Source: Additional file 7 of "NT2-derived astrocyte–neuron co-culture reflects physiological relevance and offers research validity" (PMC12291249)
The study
The authors treat human pluripotent NT2 (Ntera-2 cl.D1) cells with all-trans retinoic acid for 4 weeks to obtain neurons and astrocytes, then compare neuron-enriched and astrocyte cultures by proteomics, immunostaining and electrophysiology.

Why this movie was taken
To document the live morphology of the neuron-enriched culture ("Neu", about 60% neurons and 40% astrocytes) during the third week of maturation after retinoic acid. Single panel, no fluorescent marker: greyscale integrated modulation contrast, so the shading is optical relief. The paper describes neurons as aggregates of cell bodies with long protrusions, and astrocytes as more adherent cells of diverse shapes and sizes. One image every 10 min for 72 h at 37 °C and 5% CO2; elapsed time (hrs:min:sec) is printed top left. The scale bar is unlabelled, probably 200 µm judging from the file name.

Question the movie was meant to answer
How do the neurons and astrocytes in this culture look and behave over three days, individually and in relation to each other?

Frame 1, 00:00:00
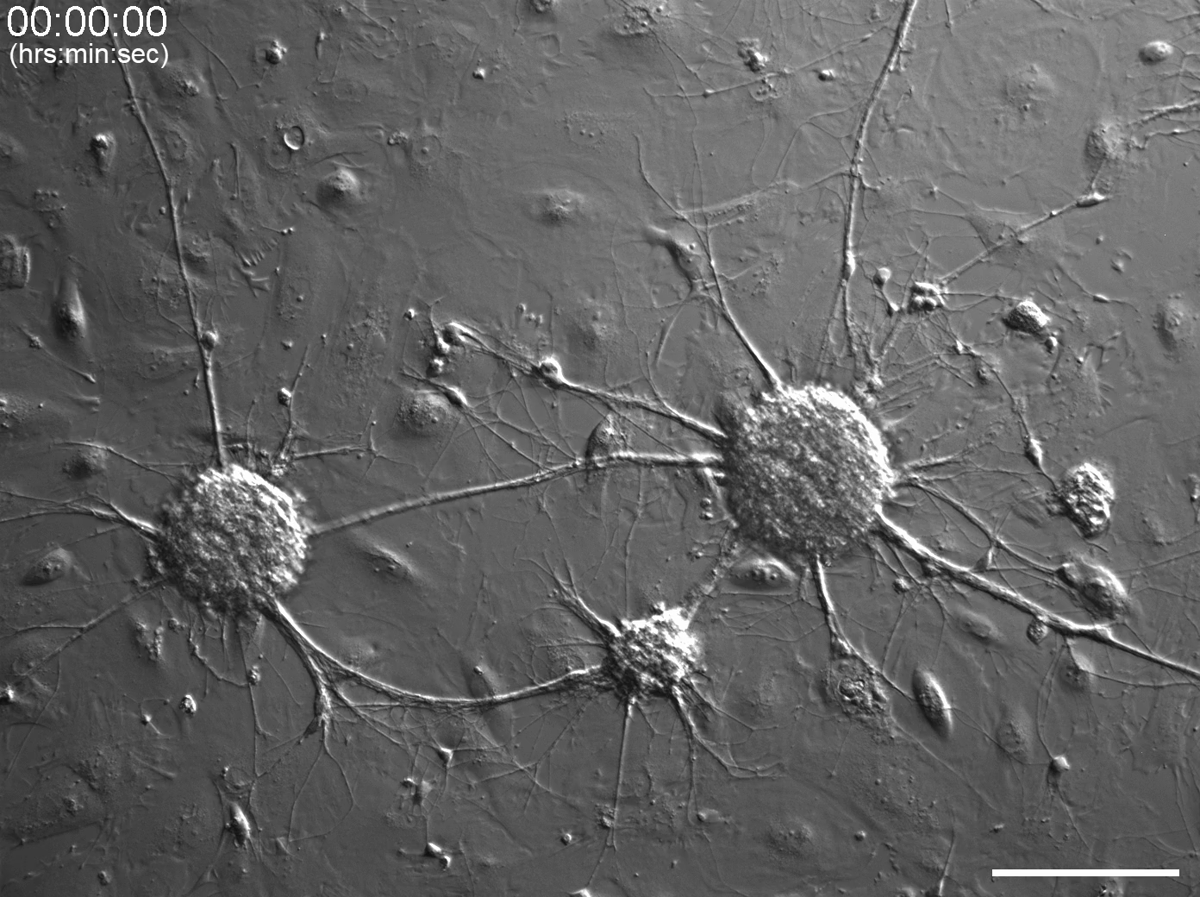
Neurons and astrocytes derived from NT2 cells share this dish, and they have sorted into two arrangements. The neurons have gathered their cell bodies into three main rounded aggregates, the largest probably about 180 µm across if the bar is 200 µm, so each must hold many cells. Neurons generally cluster like this when they adhere to one another, through molecules such as N-cadherin and NCAM, more strongly than to what lies beneath. Their neurites leave the aggregates, and many run together as thick cables that fray into fine branches at their ends, which suggests fasciculation, with neurites using one another as tracks.

The flat, low-relief cells between the aggregates, some visible mainly as a nuclear bulge, are probably astrocytes spread on the substrate; without a marker, identity rests on shape. In other cultures astrocytes supply adhesive surface and trophic support, and neurites often grow over them.

The network is already established: one cable links the two large aggregates, and a curved one joins the left aggregate to the small one. Small clumps and single rounded cells sit along or near the finer neurites. The next three days will test whether these cables carry tension, whether cell bodies migrate or aggregates merge, and how mobile the astrocytes are beneath them.

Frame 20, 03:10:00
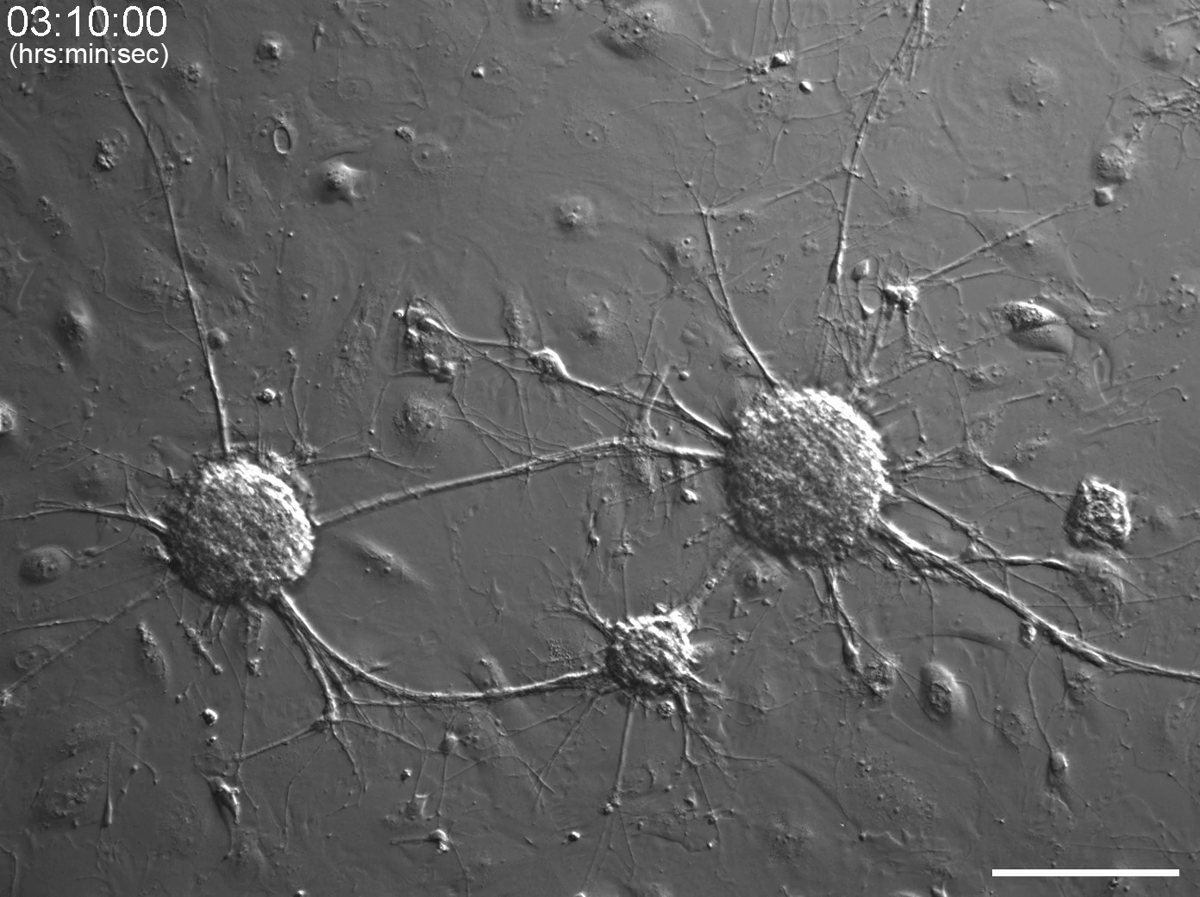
The neurons hold their overall layout while remodelling the neurites between anchor points. The three aggregates barely shift and the cables joining them persist, so any pull they exert is balanced, probably by adhesion to the substrate and opposing neurites.

Bundling, however, looks reversible. The cable below the largest aggregate and the thick one beside it loosen into several strands near their bases, suggesting that neurite–neurite adhesion gives way as individual neurites shift or pull. The neurite reaching the small clump beside this aggregate first ran in from farther up; over about two hours it swings over and joins fine branches leading directly from the aggregate. Losing one attachment under tension and zippering onto neighbours would explain this.

The flat cells move faster. Above that clump, a compact cell pushes out a broad, thin sheet within the first two hours, probably by actin-driven lamellipodial spreading. Its shape suggests an astrocyte, so compact cells here need not be neurons.

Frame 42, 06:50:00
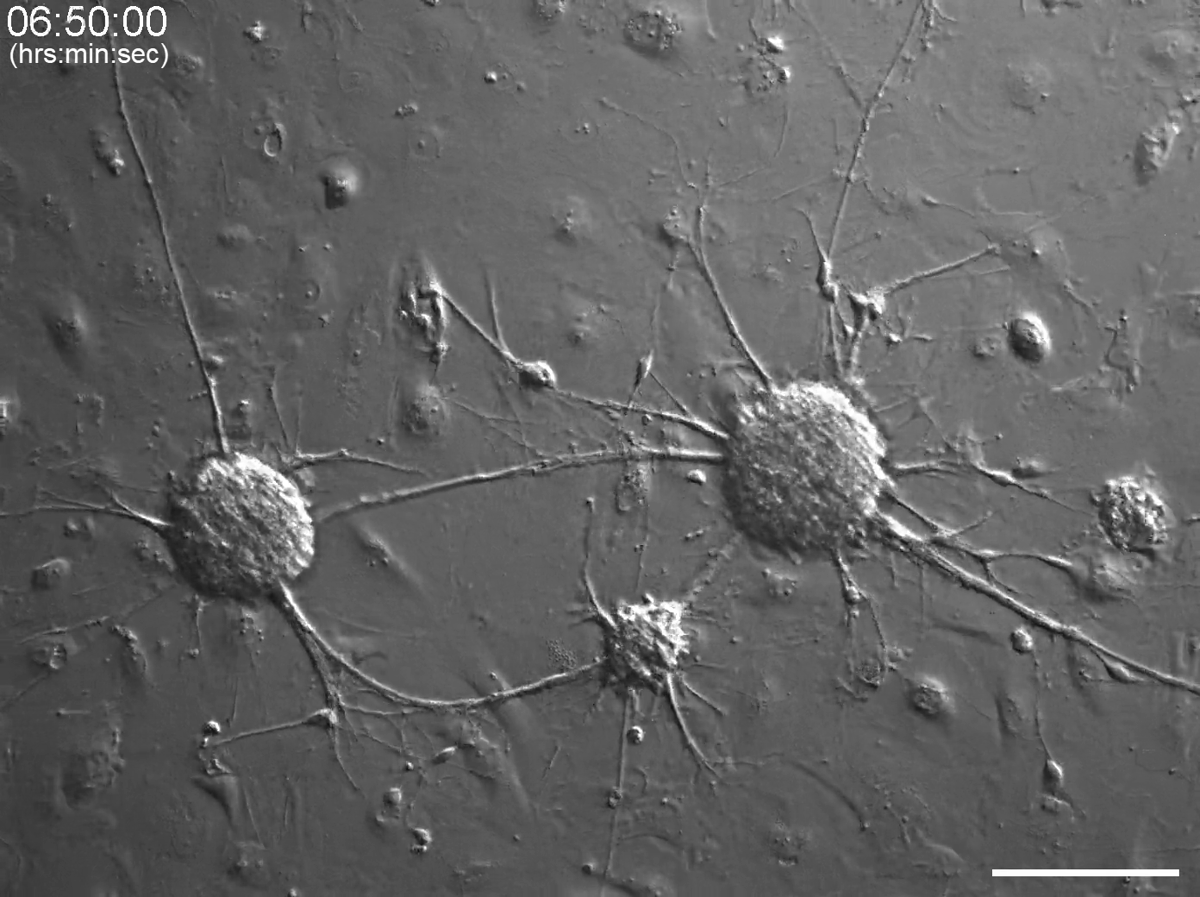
The neurons are consolidating their outgrowth: fine branches disappear while the thicker cables remain. The cable that had frayed beside the largest aggregate draws together again, supporting reversible bundling, probably through neurites zippering along one another. Around the same aggregate and the smallest one, the mesh of side branches becomes fewer, cleaner strands, partly by zippering and probably partly by retraction of poorly anchored neurites. Some of the faintest could simply have left focus, but the tighter cables are sharp.

The small clump beside the largest aggregate drifts outward by roughly 35 µm if the bar is 200 µm, and its inward neurite stretches after it, thinning to a faint strand that ends at or just short of the clump's edge. The link was therefore not strong enough to hold the clump; pull from the far side or crawling by its cells could explain the drift.

The presumed astrocyte that had spread its sheet now withdraws it over about three hours, ending as a compact oval. Actomyosin contraction with loss of adhesion is likely. Rounding before division is possible, but no division is visible.

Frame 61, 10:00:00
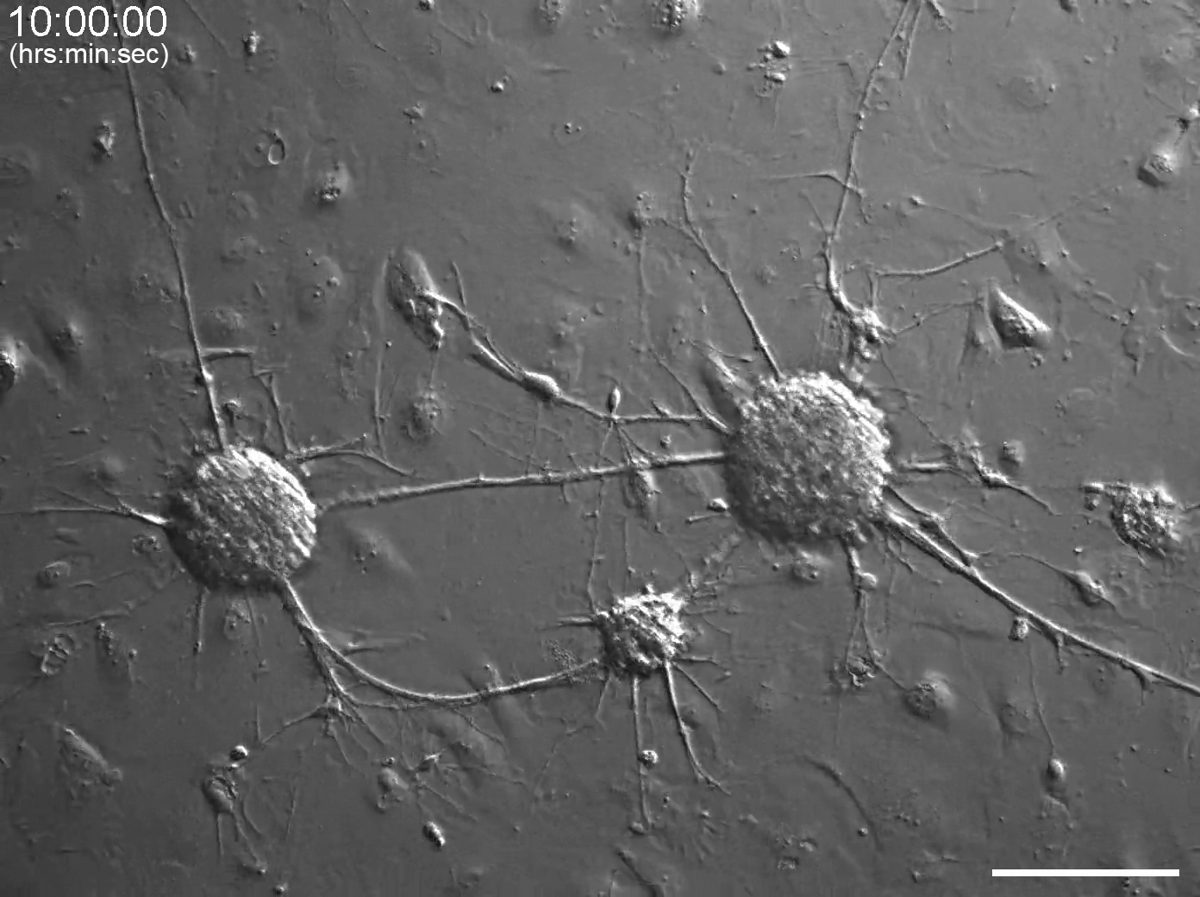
The neuronal network is tightening while its aggregates stay anchored. The cable linking the two large aggregates bowed upward earlier and now runs almost straight, although the aggregates have not moved apart. Slack was therefore taken up within the cable, or a side pull was released; actomyosin tension along neurites is a likely cause.

Above the largest aggregate, the long cable's base swings over and joins the neighbouring small clump, while that clump moves roughly 30 µm closer to the aggregate. Two attachments become one, consistent with zippering plus inward pull, though crawling by the clump's cells could contribute. Elsewhere consolidation is incomplete: the thick cable on the other side again opens into strands at its base.

The presumed astrocyte that had rounded up re-spreads into an angular shape with thin margins, starting within the first hour. It remains a single cell, so its rounding now looks more like a contraction–spreading cycle than mitosis. The flat cell beyond the opposite side clump also broadens.

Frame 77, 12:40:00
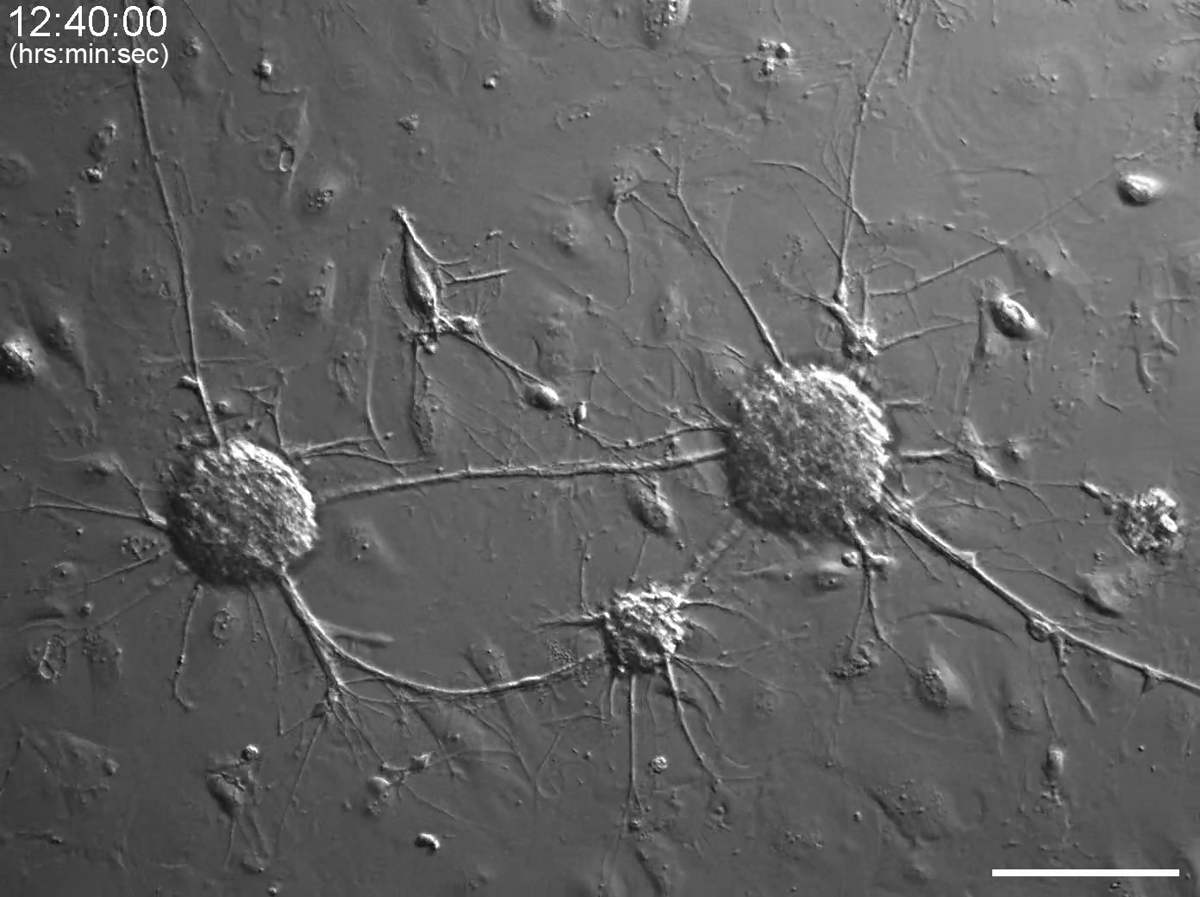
The neurons are rewiring peripheral links while the aggregates and the main cable between them stay put. Beside the largest aggregate, the cable that had opened at its base closes into one tight bundle by about 11:20, whereas the one above it splays into separate strands, so local zippering and unzippering run in parallel.

The thick neurite bundle from the upper cell group to this aggregate thins into fine, slack branches, and a small body on it shifts away from the aggregate as the neurites crossing toward the small aggregate disappear. Released side tension probably lets it slide, though migration is possible. The group's far cell, a flat granular oval at 10:00, draws within an hour into a spindle with pointed processes fixed to the neurites. Its earlier flat form suggests an astrocyte contracting against or being stretched by them, although shape alone cannot exclude a neuron.

The side clump extends a neurite to the edge of the outer granular clump; contact is likely, a synapse unproven.

The presumed astrocyte contracts again without dividing, supporting cyclic spreading, while a neighbour beside the re-zipped cable flattens.

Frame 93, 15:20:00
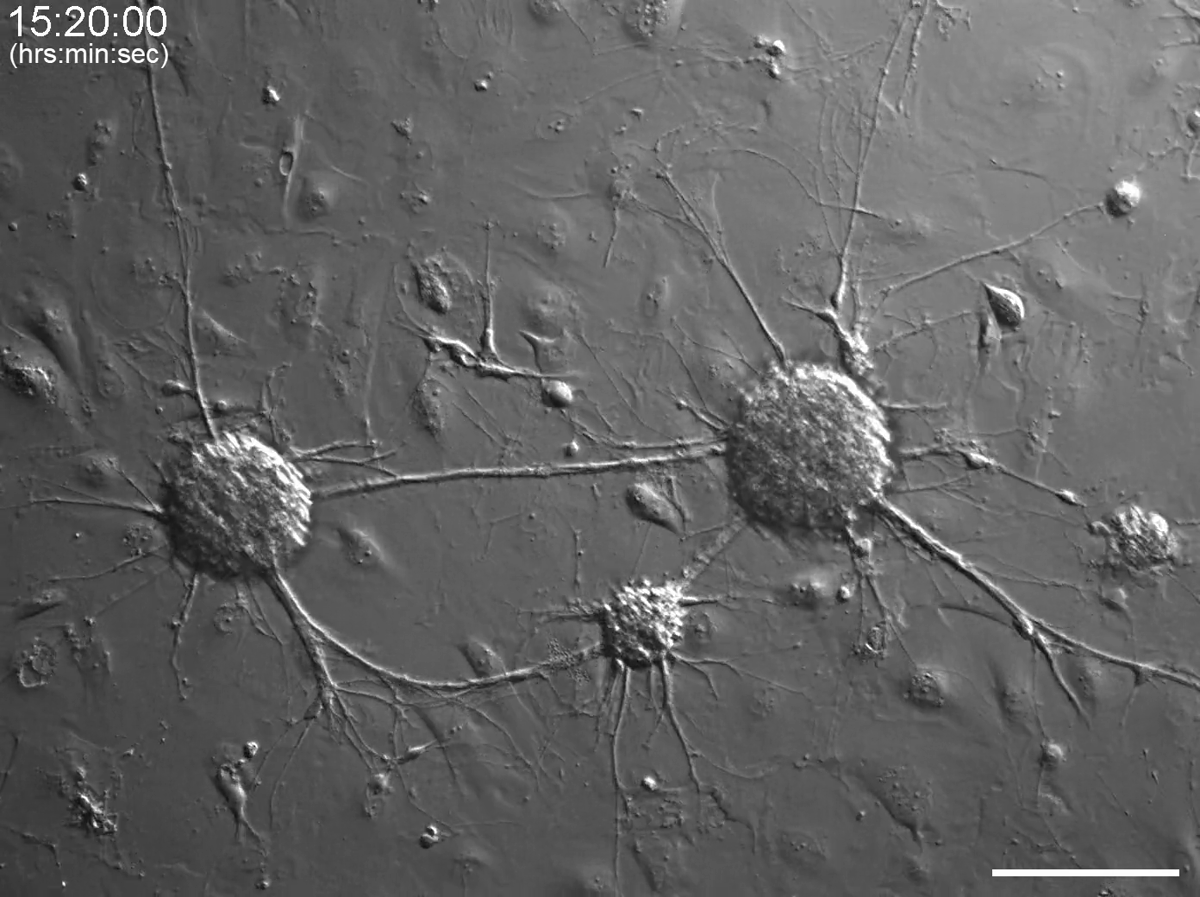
The neurons keep the main network fixed while tension redistributes among its lighter outer links. In the group between the two large aggregates, the pointed cell holds its spindle shape until about 13:10, then within 20 minutes loses its upper tip, separates from the neurites and relaxes into a flat, granular oval. Loss of an anchor or of neurite adhesion would explain this recoil, and the return to a flat shape strengthens the case for an astrocyte that had been held in tension on the neurites. The freed neurites gather into a branched bundle.

The neurite from the small clump above the largest aggregate straightens and ends visibly at a distant cell, which rounds up and shifts roughly 15–20 µm inward. Pull along the neurite is plausible, as is the cell's own contraction. The side clump's link to the outer clump also runs straighter, while that clump becomes more compact.

The cycling presumed astrocyte turns from oval to teardrop, still undivided, suggesting polarised contraction.

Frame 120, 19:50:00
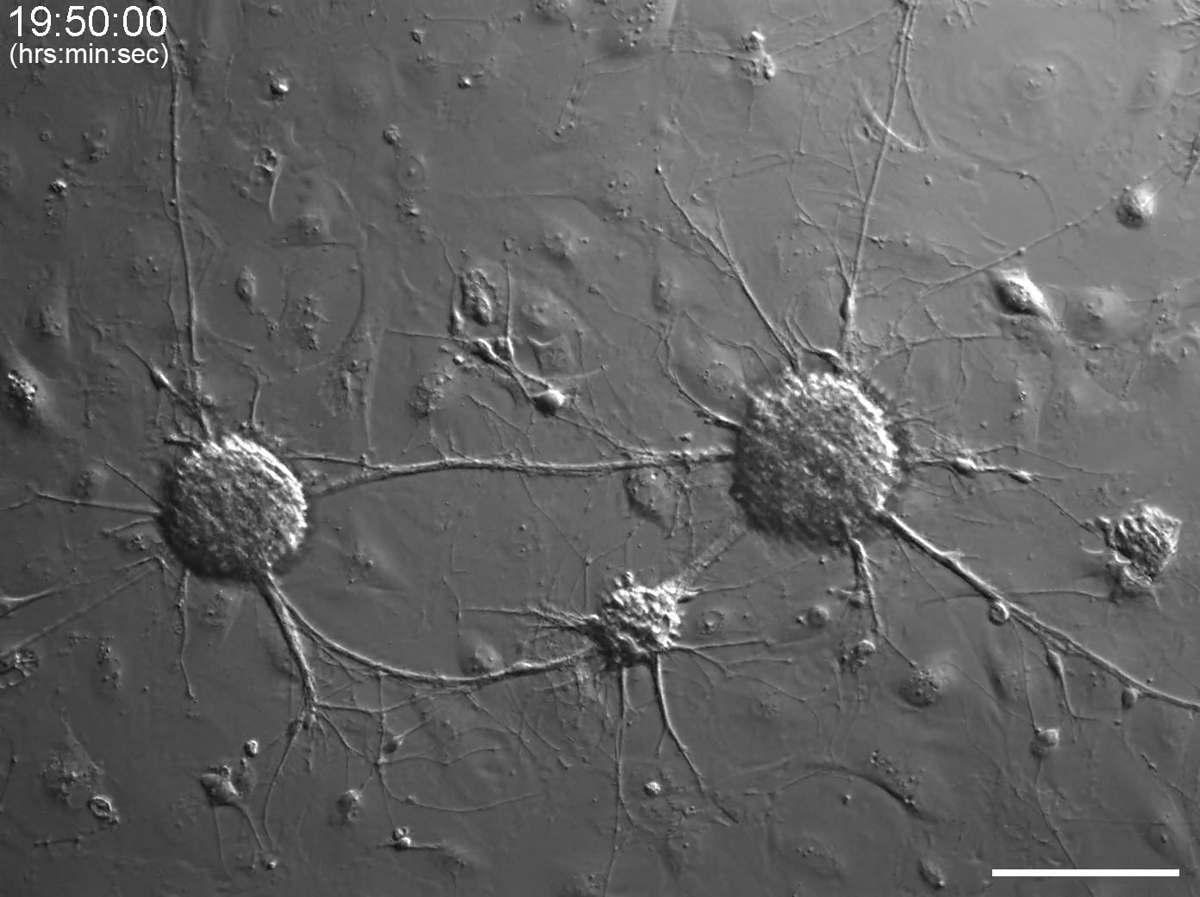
The largest neuronal aggregate is drawing neighbouring cells and neurites closer. The small clump above it lies almost against it by 16:00, then thins into strands along its edge, leaving the long cable running nearly straight in. Its cells have probably joined the aggregate, though flattening against it is possible. On the side link, the outer body moves about 45 µm inward over three hours, then stops near its partner, its neurite to the outer clump still trailing. That suggests a neuron migrating along the neurites or being pulled by them.

Zippering continues: the strands below this aggregate form one bundle, and the fork on the thick cable slides outward. A side neurite from the left aggregate joins the main cable, which bows slightly toward the junction.

The cycling presumed astrocyte rounds by 16:00–16:50, then re-spreads. The flat cell beside it was already there, so division remains unsupported. The oval cell under the main cable flattens after 16:50, so such shape cycling is not unique to one cell.

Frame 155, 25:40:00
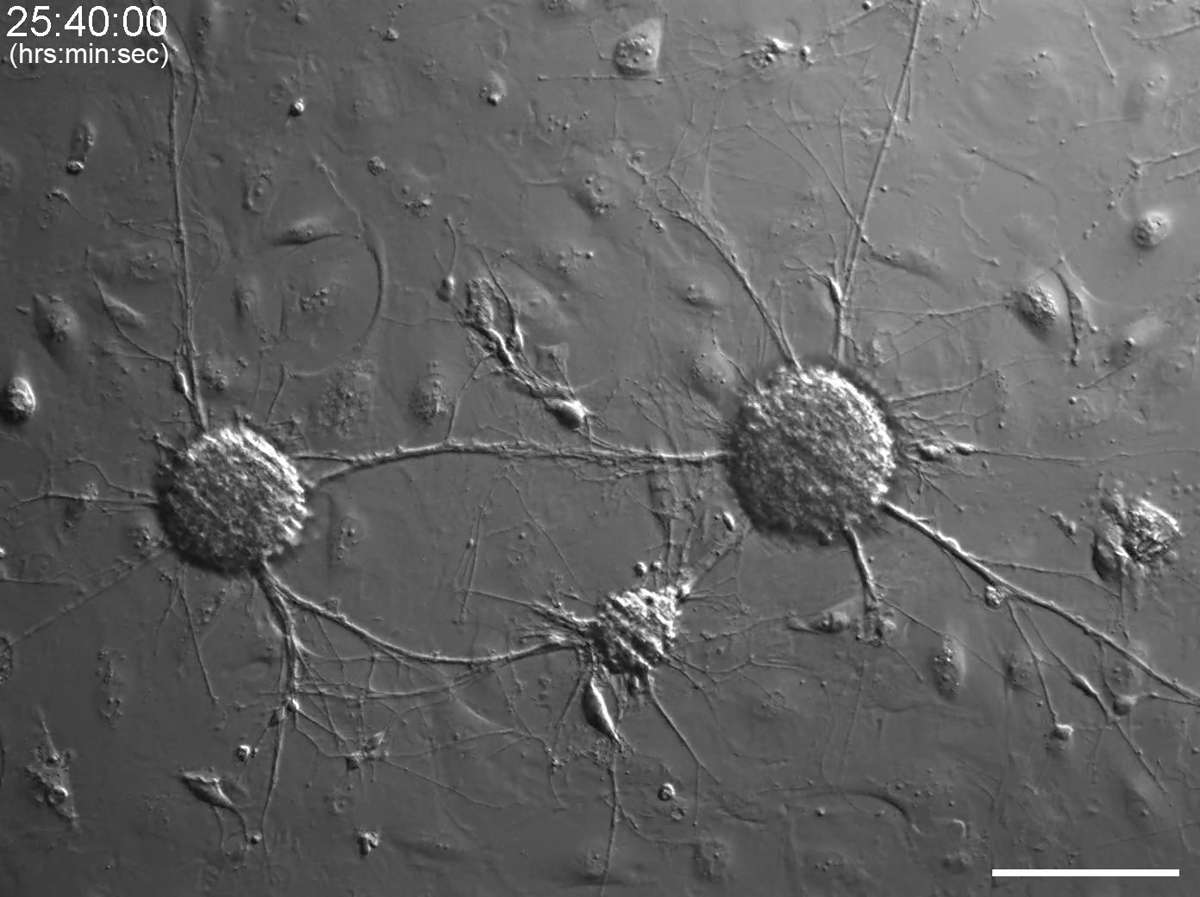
Neuronal attachment is being traded between partners while the large aggregates stay in place. On the largest aggregate's side link, the outer body resumes its inward travel, so its earlier stop was only a pause; it now nearly touches its partner. Its trailing neurite no longer reaches the outer clump and points past it, suggesting that the contact was weak.

Beside the smallest aggregate, a flat cell that lay spread under the edge of its neurites, its nucleus visible, gathers itself up between about 23:00 and 23:40 and becomes a spindle with one tip on a neurite. It did not leave the aggregate: it contracted where it lay. Its spread form makes it a presumed astrocyte, probably contracting between the neurite and a remaining foothold on the substrate.

Above the main cable, loose neurites draw into a thick cord, and a branch now joins the cable where it bows upward, consistent with a side pull.

The cycling presumed astrocyte rounds, then flattens again, with no clear division. A flat cell at the outer clump also spreads and retracts.

